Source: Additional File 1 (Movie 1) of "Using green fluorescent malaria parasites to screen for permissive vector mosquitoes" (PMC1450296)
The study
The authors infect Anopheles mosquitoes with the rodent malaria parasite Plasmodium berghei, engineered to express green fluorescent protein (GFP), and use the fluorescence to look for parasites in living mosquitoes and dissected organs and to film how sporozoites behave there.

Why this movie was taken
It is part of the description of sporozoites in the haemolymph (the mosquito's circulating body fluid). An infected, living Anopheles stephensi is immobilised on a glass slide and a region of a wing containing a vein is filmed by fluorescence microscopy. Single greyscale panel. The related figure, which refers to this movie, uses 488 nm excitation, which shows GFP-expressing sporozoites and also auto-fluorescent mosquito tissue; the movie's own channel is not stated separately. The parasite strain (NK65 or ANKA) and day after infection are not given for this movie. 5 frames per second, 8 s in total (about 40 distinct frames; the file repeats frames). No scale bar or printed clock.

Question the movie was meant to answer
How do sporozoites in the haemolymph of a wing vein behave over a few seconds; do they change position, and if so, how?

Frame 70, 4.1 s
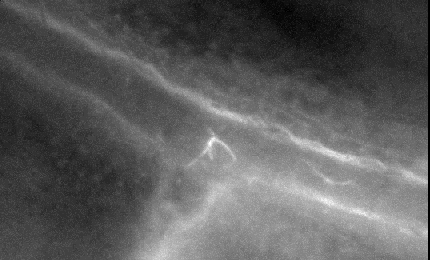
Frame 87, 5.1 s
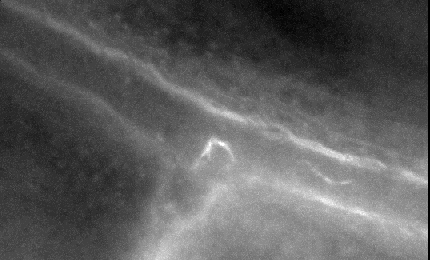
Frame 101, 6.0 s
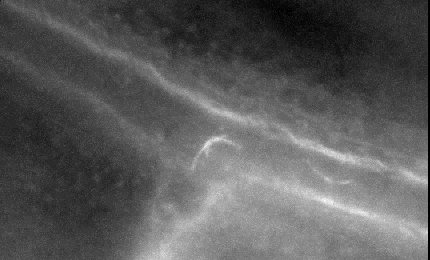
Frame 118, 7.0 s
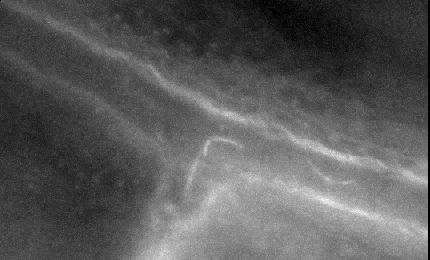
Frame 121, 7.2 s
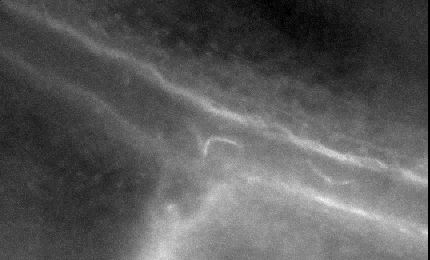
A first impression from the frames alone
A drifting sporozoite is caught on an anchored one for about 3 s and then released into the branch. Seen: a slender body lies across the hook's bend by 4.1 s, remains with it until about 6.8 s, slides toward the branch at 7.0 s and is a blurred glow inside the branch at 7.2 s. The hook is uncovered again in its old place. The newcomer's bowed arm changes in the same step as the hook's reopening (5.9 to 6.0 s), which suggests mechanical contact. Inference: an anchored parasite may act as a snag or adhesive site that slows others in the circulation, a parasite-parasite interaction the background does not mention. Overlap in projection remains possible.

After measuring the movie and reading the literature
A drifting malaria parasite briefly snags beside another
In one mosquito's wing vein, one of the four or five malaria parasites seen drifting past a stuck parasite halted on or beside it for about three seconds and was then swept into a side branch.

This is one event in one movie, and two deciding tests, depth-resolved imaging and the same spot without a resident, cannot be run here. Two malaria sporozoites sit stuck in a mosquito wing vein while others are carried past. The first reader saw one traveller apparently caught on the hooked resident at a junction and later let go.

The halt is real. A faint streak reaches the hook at 3.6 s; by 3.8 s a second slender body lies across its bend, and it stays in three successive poses until about 6.6 s, when it slides into the branch. Three other travellers clearly took the same route without stopping for more than an image or two, so one of four was held. A fifth, weak streak at 5.0 s, while the captive was still held, stands above its null (2.0 against a maximum of 1.2) but has no upstream counterpart, so it is only probable. Flow is episodic, and release comes with a new surge. If the 5.0 s streak is discounted, a lull in flow becomes a better rival.

Was there contact? The reader's main argument, that both bodies change pose together at 5.8 s, is weak. The whole right vein changes in that same step, and the resident's arm had already flipped at 3.0 s with nothing resolved on it. Better evidence comes from the resident's short leg. It was unmoved by the first passer, shifted 1.7 px as the captive draped, and ended 1.9-3.7 px from its start. Surrounding tissue moved no more than 0.15 px, and a synthetic overlap biases the reading by under 0.2 px. But the leg also moved about 2 px at 3.0 s without a newcomer, and a last passer may have added to the final shift. Contact is likely (about 75%, inference), not shown.

Whether the resident is the snag, or an unlabelled strand holds both, is untested. Both bend at the same apex. Figure 2B shows nothing there at 568 nm, but a transparent structure would be missed. In insect wings particles and blood cells stick on tissues and tracheae can impede flow. Nothing calls for specific adhesion between parasites.

The paper itself reports stuck and passing sporozoites in this movie; a temporary halt is in neither text nor figures. Sporozoites bundling in glands is published. What remains new is a single passive halt beside a stuck sporozoite. Movie 2 offers co-drifting pairs but no clear anchored target.

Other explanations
These overlap and do not sum to 100%. 
1. SHARED HIDDEN SNAG (strand, trachea, wall irregularity) holding both cells, about 45%. For: same apex; the resident is itself held there; particles and haemocytes stick on tissues and tracheae can impede flow in insect wings. Against: nothing visible there at 568 nm in Fig. 2B, though an unlabelled strand would not show. 
2. LULL IN FLOW, about 10%. For: flow is episodic, the first passer lingers in the branch from about 1.0 to 2.8 s, and release comes with a surge. Against: streaks at 3.2 and 3.6 s and a probable one at 5.0 s. If the 5.0 s streak is not a parasite, this rival gains, since no other tracer is resolved between about 4 and 6.4 s. 
3. PROJECTION OVERLAP, about 15%. For: widefield. Against: matched bend and the resident's displacement. 
4. FIELD-WIDE movement, focus or flow step at 5.8 s. Likely explains the simultaneous arm change, not the arrest, which began about 2 s earlier. 
5. ACTIVE gliding or adhesion by the newcomer, about 5%. Against: static between jumps; authors saw no gliding in several thousand haemolymph sporozoites.

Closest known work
NEAREST: PMC1450296 (opened, source): same movie; stuck and passing sporozoites reported. Left as new: one passer's 3 s halt at a stuck one and the resident's displacement. 
PMC10036482 (opened at passages): grasshopper wings; pulsatile flow that stops or reverses, particles and haemocytes stuck on tissue, tracheae impeding flow. Same kind of passive sticking; differs in insect and particles, no capture on a stuck cell in the passages read. 
PMC6686039 (opened at passages): sporozoites touch, bundle and pile up at barriers in fixed salivary glands; no flow. 
PMC5262382 (opened at passages): floating and attached sporozoites scored in vitro; no capture on another cell in those passages. 
PMC3660217 (opened at passages): few haemocytes in wings; no sporozoite snagging. 
PMC3116815 (opened at passages): gliding in obstacle arrays, active not passive. 
PMC3510235 (not opened, abstract only): pathogens accumulate at the mosquito heart.

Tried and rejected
Whole-box intensity excess was dominated by background and dropped for path, strip and template-subtracted measures. Repeated frames, drift and saturation excluded. Return of the newcomer out of the branch dropped after an upstream streak appeared at 3.6 s. Complete absence of flow during the arrest weakened, not excluded, by the 5.0 s streak. Tissue movement and ridge overlap as causes of the leg shift tested and rejected. The simultaneous flip at 5.8 s rejected as independent proof of contact. An automatic stationarity count in movie 2 could not separate slow drift from anchoring, so no null is claimed. Ten searches found no report of the event.

